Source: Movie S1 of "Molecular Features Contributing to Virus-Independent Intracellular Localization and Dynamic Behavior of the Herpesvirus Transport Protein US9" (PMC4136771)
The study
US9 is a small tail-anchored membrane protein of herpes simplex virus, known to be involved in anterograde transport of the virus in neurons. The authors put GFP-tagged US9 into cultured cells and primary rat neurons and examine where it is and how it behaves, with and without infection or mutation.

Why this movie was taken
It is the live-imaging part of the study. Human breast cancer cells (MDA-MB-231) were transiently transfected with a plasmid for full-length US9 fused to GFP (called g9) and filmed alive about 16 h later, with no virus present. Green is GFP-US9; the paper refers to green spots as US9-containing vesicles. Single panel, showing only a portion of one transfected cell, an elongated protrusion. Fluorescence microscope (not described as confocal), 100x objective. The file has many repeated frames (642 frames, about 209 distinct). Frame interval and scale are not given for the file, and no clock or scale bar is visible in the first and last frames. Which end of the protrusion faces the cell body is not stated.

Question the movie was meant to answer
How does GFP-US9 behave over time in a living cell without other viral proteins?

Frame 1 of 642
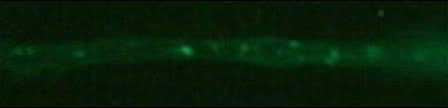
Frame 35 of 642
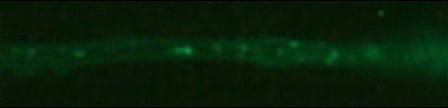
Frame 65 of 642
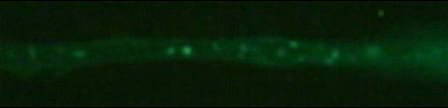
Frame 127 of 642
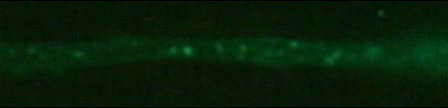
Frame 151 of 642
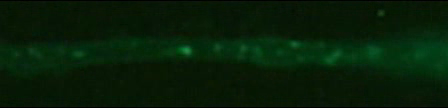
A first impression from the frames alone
A carrier treated as parked creeps slowly toward the hazy end for the whole movie. Seen: this faint US9 membrane starts clearly separate from the parked punctum on its hazy-end side and ends close beside it. The gap shrinks to less than half by small, mostly one-way steps. The parked punctum, the bright margin punctum and the far-end punctum barely change position, so whole-protrusion drift does not explain it. The outward traveller covers more distance in less than half the time and moves the opposite way. The notes mention only small nudges of this carrier (around frames 185 and 383) and otherwise call it parked. Inference: US9 membranes may have a third state besides parked and running, a slow retrograde creep. It could come from motors working against a tether, sliding of a microtubule that carries the vesicle, or flow of cortex or surface membrane. If the carrier lies on the surface, its motion may reflect rearward membrane or cortex flow, not vesicle transport.

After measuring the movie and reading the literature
One faint vesicle inches inward in two bouts
One faint vesicle in one cell, which looks parked, actually shifts about two micrometres toward the cell body in about half a minute, mostly in two short bouts with rests between; what moves it was not tested, and familiar stop-and-go vesicle transport is the simplest guess.

What was not tested comes first. The live movie has one colour and no labelled microtubules, actin or motors, so no cause can be established. Everything concerns one vesicle in one cell; Movie S2 is the same recording encoded again.

The first reader saw a faint GFP-US9 spot, called parked, end much nearer its neighbour on the hazy-end side. That is correct. Three estimators move it about 16-18 pixels, and the gap shrinks from about 27 to 10. The fixed background speck and margin punctum do not move; some other still puncta shift by up to 2.5 pixels in either direction, far too little to explain it. The S2 encoding gives the same track.

A creep lasting the whole movie is not what the pixels show. The spot gains about 4 pixels in frames 165-205 and 8 in frames 325-465, and is still for the last 176 frames. A tracker given only a straight-line guide finds the same bouts, and S2 agrees. Against this, I chose the intervals by eye, an automatic search found the second bout but not the first, and strongly correlated noise on a constant drift could mimic the bend in 5.7% of simulations. The spot was not exchanged when the traveller passed: the two stay in different rows and are both visible.

Fig 4A puts the cell body at the hazy end, so motion is retrograde. With indirect calibration the shift is about 1.9 micrometres in 26 seconds, with bouts of about 0.4 and 0.15 micrometres per second.

Is this a third state? It cannot be told. A retrograde-only state is contradicted by a spot creeping outward at about 0.09 micrometres per second, but that same spot leaves open a slow state in both directions: at most two of six movers. Cortical flow is unlikely, because the margin punctum stayed put and the carrier stopped. Intermittent motor transport is my guess at about 55%, but only one of five other movers clearly rests and then runs. Purified dynein and kinesin-3 on vesicles produce runs and pauses; fibroblast vesicles alternate bursts and rests, though their bursts are faster and briefer. The spot widens but stays wide while resting, so shape does not decide.

The paper reports short movements without preferred direction and marks only two long movers. What is left as new is one unmarked vesicle's slow inward progress. Interest is low.

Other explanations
(1) A genuine slow loaded state: tug-of-war or tethered motor, or a sliding microtubule, about 30%. For: bout 2, and the x=330 spot creeping outward at about -0.09 um/s for about 5.7 s. Against: it is not retrograde-specific (1 inward, 1 outward); no label to separate it from short unresolved runs and pauses.
(2) Tethered random motion, about 8%. Long-lag MSD exponents are 1.8-2.0, but short-lag ones are 1.2 (near diffusive), from one track with overlapping windows; the coarse sign test is only p=0.047.
(3) Cortex or surface-membrane flow, about 3%. The upper-margin punctum moves +0.05 px and the carrier stops for the last 176 frames. Surface location untested.
(4) Exchange at the crossing, or a faint second vesicle or tubule, about 2% for the whole effect; late elongation toward the parked punctum could bias the last few px. The first bout precedes the crossing.
(5) Drift, stretch or encoding, about 2%. Speck fixed; S2 agrees. Compression before either file was made cannot be tested.

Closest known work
Nearest: PMC10662051 (opened). Same: vesicles run, pause and elongate during pauses below 0.2 um/s. Differs: purified motors in vitro, no US9.
PMC6125338 (opened): fibroblast vesicles alternate directed bursts (about 0.5 um/s, under 0.5 s) with non-directed periods up to about 25 s; this carrier's bouts are slower and longer.
PMC3906151 (opened): free, caged and directed granules, all with instant speed about 0.04 um/s; other cell and sampling.
PMC13015778 (opened, passages): proposes cargo co-migrating with microtubules (rival 1).
PMC3602541 (opened, passages): PRV GFP-Us9, capsids scored anterograde, retrograde or stalled; no slow class in passages read.
PMC4256261 (opened, passages): PRV particles run fast, pause, exocytose.
Left as new: only that one virus-free GFP-US9 vesicle, seemingly parked, makes about 1.9 um of slow net inward progress.

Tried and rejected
Rejected: steady creep for the whole movie (segment slopes, 176-frame final rest); field drift; vesicle exchange at the crossing; S1-file compression; retrograde-only slow class (one outward slow mover).
Not rejected: slow loaded state, microtubule sliding; random motion only weakly disfavoured.
Withdrawn from my first version: that other vesicles in general show stop-go motion (only 1 of 5 clearly does); widening as support for a motor tug-of-war (it persists in rests); BIC as support for both bouts (it does not pick the first).
Failed measurement: the first nearest-peak tracker was captured by neighbours and is unused. The replacement recovers the visible traveller and runner as positive controls, but its short "spot350 out" and satellite tracks are too short for firm speeds.

